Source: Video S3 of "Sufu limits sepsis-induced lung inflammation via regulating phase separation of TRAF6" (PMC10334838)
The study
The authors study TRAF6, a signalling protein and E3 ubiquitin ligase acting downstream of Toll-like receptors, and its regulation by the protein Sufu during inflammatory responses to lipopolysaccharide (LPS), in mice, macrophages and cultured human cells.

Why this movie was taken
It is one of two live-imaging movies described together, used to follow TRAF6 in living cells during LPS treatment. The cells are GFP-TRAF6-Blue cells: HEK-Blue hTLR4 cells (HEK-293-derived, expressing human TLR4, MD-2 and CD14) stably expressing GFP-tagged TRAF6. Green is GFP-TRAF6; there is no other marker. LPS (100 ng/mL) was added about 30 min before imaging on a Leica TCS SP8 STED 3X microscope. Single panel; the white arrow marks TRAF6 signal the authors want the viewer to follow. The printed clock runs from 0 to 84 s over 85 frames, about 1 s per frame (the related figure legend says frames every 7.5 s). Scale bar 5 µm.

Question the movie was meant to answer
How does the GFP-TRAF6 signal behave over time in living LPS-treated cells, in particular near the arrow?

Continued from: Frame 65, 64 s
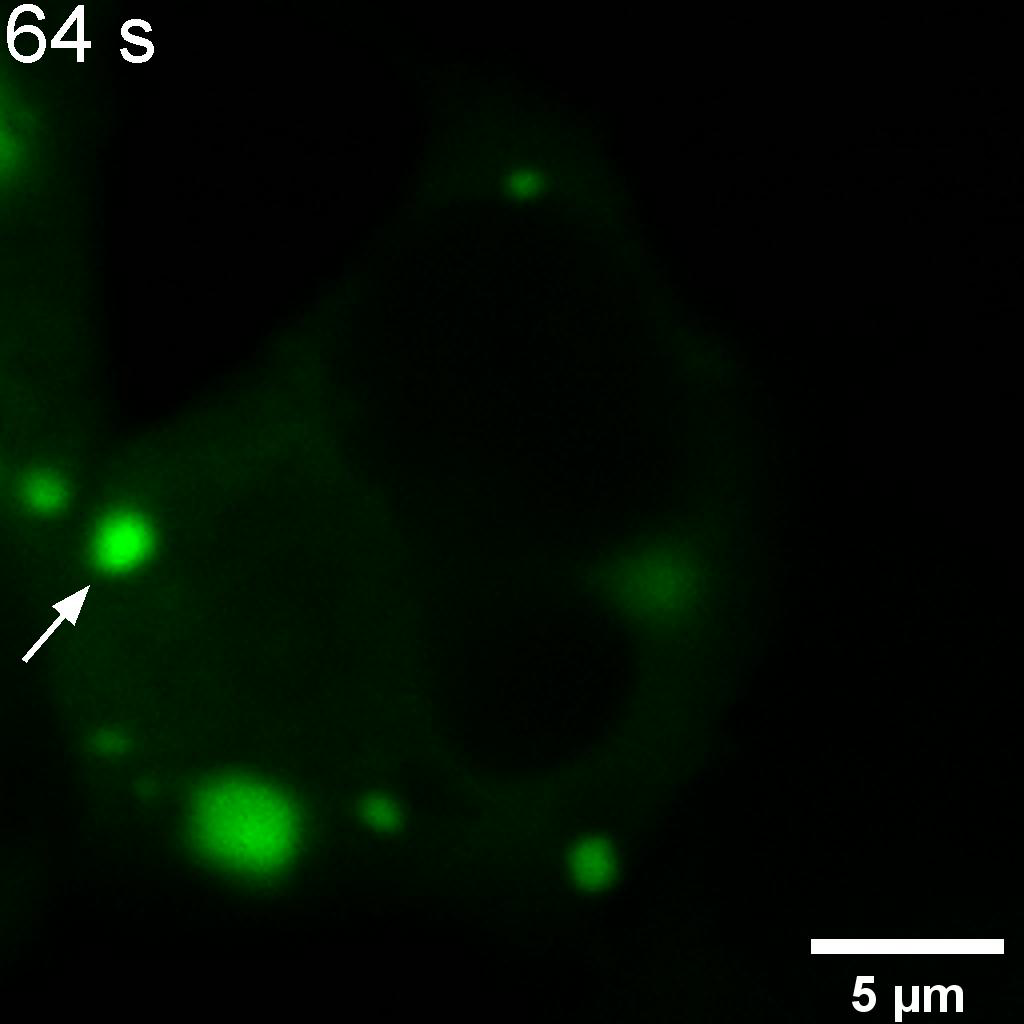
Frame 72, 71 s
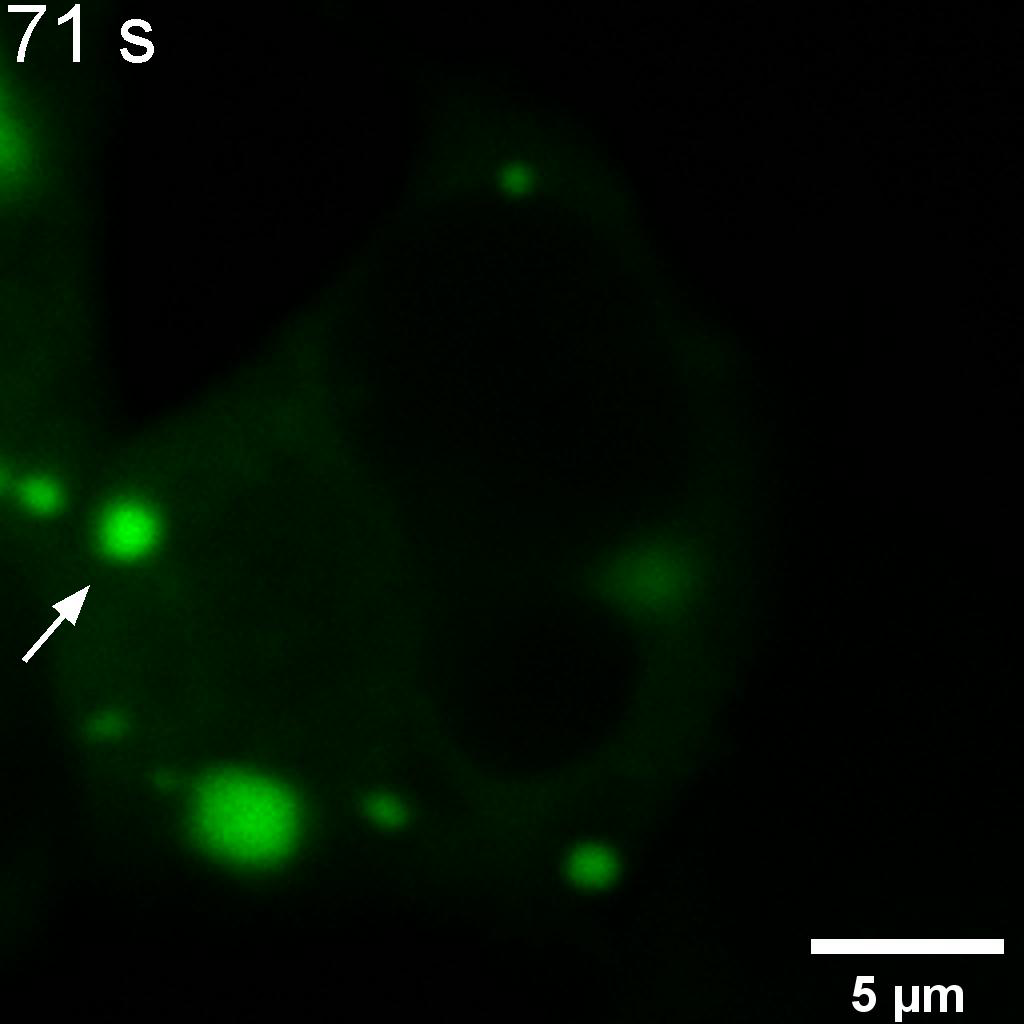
The merged TRAF6 body at the arrow regains its round outline, as a soft droplet would once a deforming force eases. It is mildly oval until about 68 s, then rounds up by 70–71 s at about 1.8 µm across, without splitting. This second recovery favours a surface-tension-driven liquid over a set solid, although rotation of an oval body could look similar. The droplet also moves about 0.3 µm and stays roughly 2.3–2.5 µm from its nearest neighbour, so the approach I noted at 64 s has stalled, as it would if membranes of two cells lie between them.

The other TRAF6 body comes back into view beside that neighbour from about 66 s. They lie very close at 71 s but remain distinguishable, so fusion is not shown. The tiny body near the largest one likewise comes almost to its edge without visibly merging. Such encounters probably depend on cytoplasmic jostling, with depth or tethering limiting true contact.

The bleached body gains almost no further signal, holding at just over three-quarters of what it lost, so the exchangeable part of its TRAF6 is probably nearly replaced.

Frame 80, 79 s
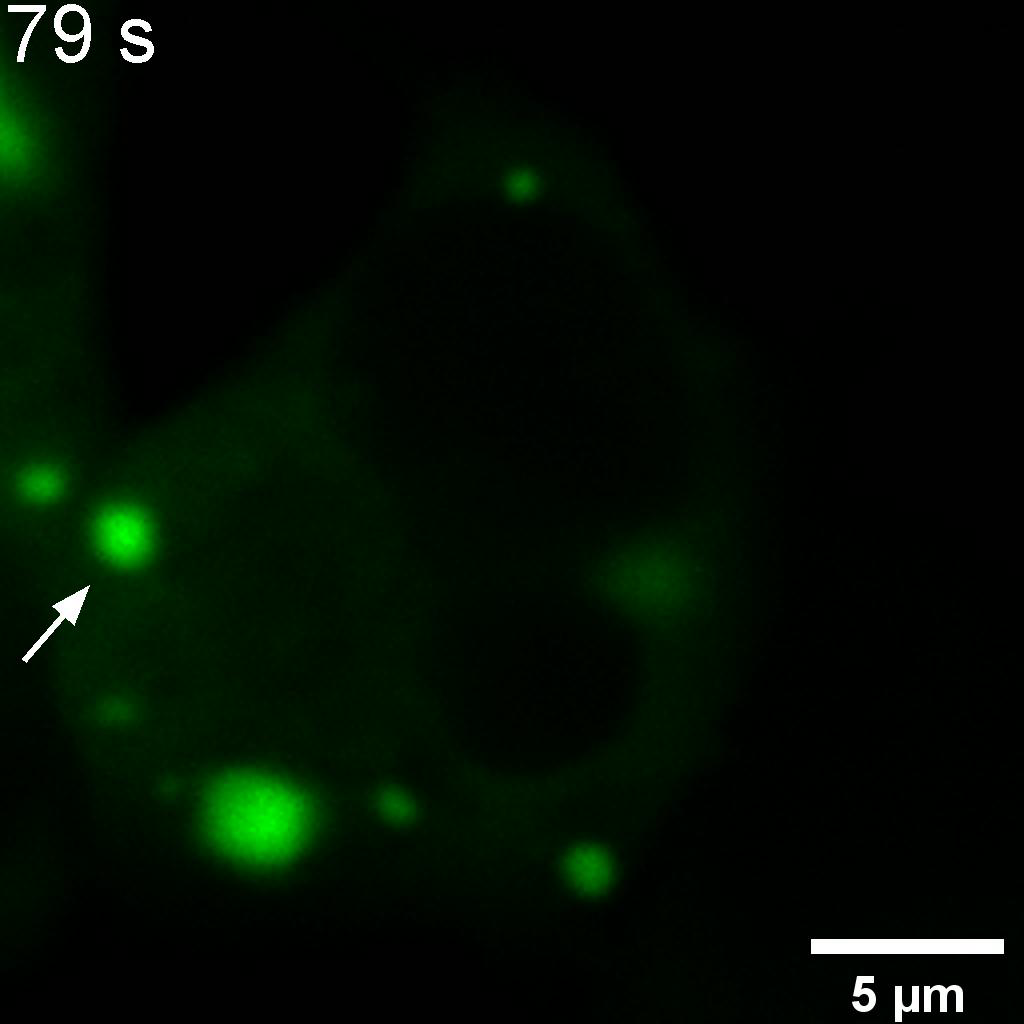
The TRAF6 droplet at the arrow stays a single, nearly round body about 1.8 µm across while shifting only 0.1–0.2 µm. It has now persisted almost a minute after its waist filled, so the fusion looks stable rather than a passing overlap. It stays about 2.5 µm from its nearest neighbour.

The other encounters come apart. The TRAF6 body beside that neighbour fades from view by 72–73 s; the neighbour neither swells nor brightens, so it more probably left the field or focal plane than fused. The tiny body also parts slightly from the largest one as the latter shifts about 0.3 µm. Condensates probably need sustained contact to merge, which jostling often breaks.

The largest body becomes rounder and brighter, while the one between the dark compartments fades further. Opposite changes in one cell fit small depth shifts better than TRAF6 moving between bodies, though slow exchange is not excluded. The bleached body's signal has stopped rising, at roughly three-quarters of its loss, so part of its TRAF6 may exchange more slowly or have no unbleached supply left to draw on.

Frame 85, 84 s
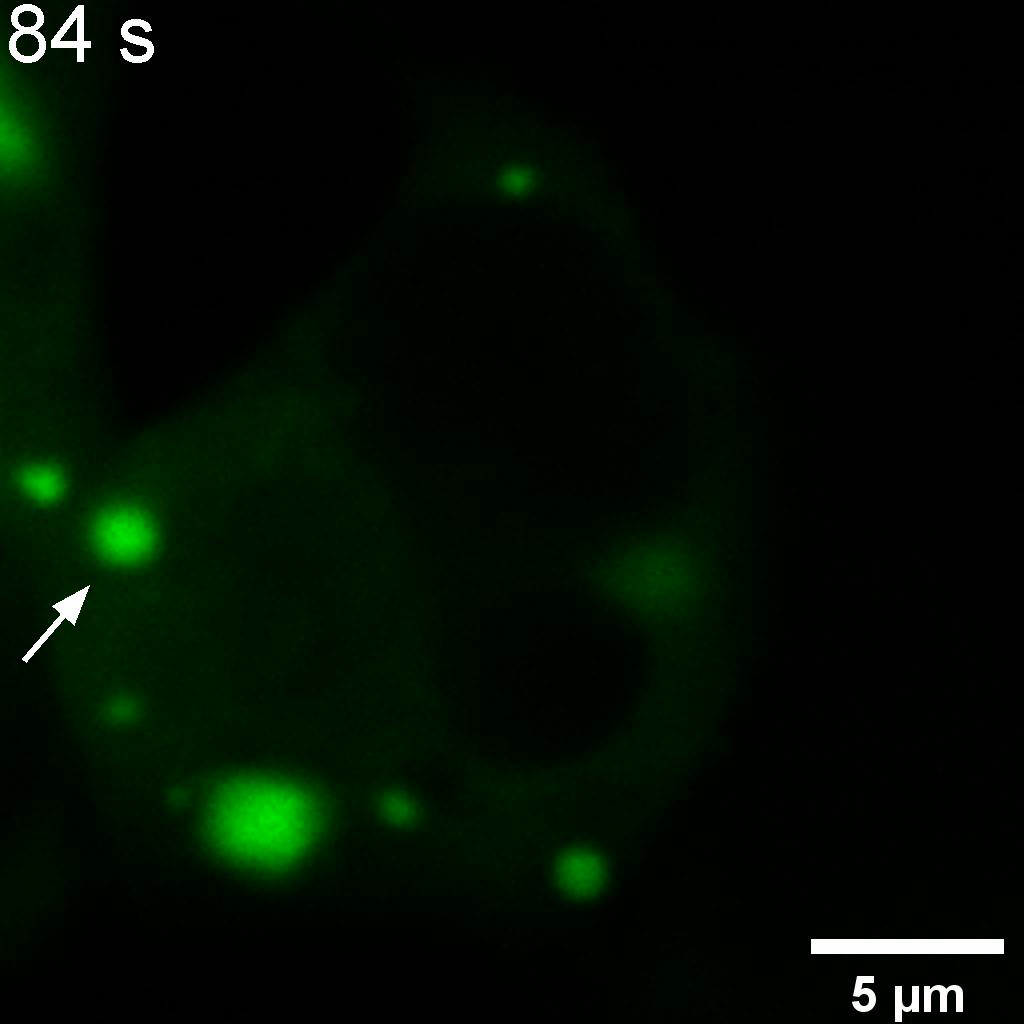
The TRAF6 droplet at the arrow changes little in these last 5 s: it remains a single, near-round body about 1.8 µm across, with no splitting, just over a minute after its waist filled. It dims slightly, probably from repeated imaging or a small depth shift. Its nearest neighbour, probably in the adjacent cell, stays separate at about 2.5 µm. The largest body broadens and flattens slightly again, while the tiny body beside it moves along with it without merging. The cell outline and other bodies do not follow, so local cytoplasmic movement, rather than a stage shift, probably carries both.

Across the movie, two TRAF6 bodies joined, relaxed into one with little loss of signal through the join, and stayed together, behaviour expected of a viscous, liquid-like condensate with surface tension. The bleached body refilled to about three-quarters of its lost signal over roughly a minute, which adds evidence of molecular exchange. Because only one fusion is seen and other bodies remain irregular or separate, this need not describe them all. Without untreated cells or a signalling readout in this movie, LPS dependence and any effect on TRAF6 ligase activity remain open, and the GFP-tagged, stably expressed TRAF6 may itself favour condensation.

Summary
TRAF6 relays TLR4 signals in the known pathway, assembling through its TRAF and RING domains and building K63-linked ubiquitin chains that recruit TAK1 and IKK. About 30 min into LPS, GFP-TRAF6 is already divided between a dilute cytoplasmic pool and bodies about 0.5–3 µm across (0 s). One body at the cell's lower edge loses most of its signal at 4–5 s, almost certainly by deliberate bleaching. It then refills in place to about 30% of the loss by 13 s, 60% by 33 s and a plateau near 75% by 64–71 s, so much of its TRAF6 exchanges over tens of seconds. At the arrow, two bodies touch from about 9 s and their waist fills at 18–20 s. The tapered product (24 s) rounds up by about 36–50 s, as surface tension would make a viscous droplet do. It deforms slightly at 57–68 s, rounds again by 71 s, and remains single at 84 s. Other bodies jostle and approach, but no other fusion is seen.

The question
The movie answers this partly. Near the arrow the behaviour is clear: two GFP-TRAF6 bodies (0 s) join (18–24 s), relax into one near-round body (36–42 s) and stay merged (71 and 84 s). Their summed signal is unchanged to within a few per cent from first contact to 33 s. Size also fits: bodies of about 1.6 and 1.1 µm should combine into a sphere of about 1.8 µm, as observed. This fits coalescence of liquid-like condensates better than rigid aggregates colliding. Fusion and relaxation of TRAF6 droplets were also reported in 293T cells given another bacterial ligand, ADP-LD-heptose (PMC10865109). The companion fusion movie shows a second pair joining and becoming compact, although its product is elongated again by the end. The companion movie of PBS-treated cells also contains micrometre-sized TRAF6 bodies, so in this cell line they can form without LPS. Neither movie tests whether LPS changes fusion, whether fusion alters signalling, or how Sufu acts.

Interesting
First, the bleached body recovers to about 75% with a half-time near 15 s on the printed clock. This could mean a mobile TRAF6 fraction alongside a slower one, or a limited unbleached supply. I am confident of recovery, less of an immobile fraction. The printed clock runs at 1 s per image, whereas the authors' FRAP protocol states 1.5 s, so absolute rates are uncertain. Half-body bleaching, with unbleached bodies as controls, would separate internal mixing from cytoplasmic exchange.

Second, the fused body takes roughly 16 s to round after its waist fills, slow for a micrometre-sized droplet. Ubiquitin chains or TRAF6 oligomer contacts could make it viscous; confidence is low from one event. Relaxation time against size could be compared across many fusions, using RING- or oligomerisation-defective TRAF6.

Third, the largest body, its tiny neighbour and the small bodies on either side of them all shift in roughly the same direction, by about 0.3–0.6 µm, between 71 and 84 s. The cell outline stays still, the arrow droplet barely moves and the bleached body shifts the other way. This rules out stage drift as the cause and suggests regional cytoplasmic movement or shared tethering, which could limit fusion. I am fairly sure of the movement, not its cause. Volumetric tracking with actin or microtubule labels and inhibitors would test it.

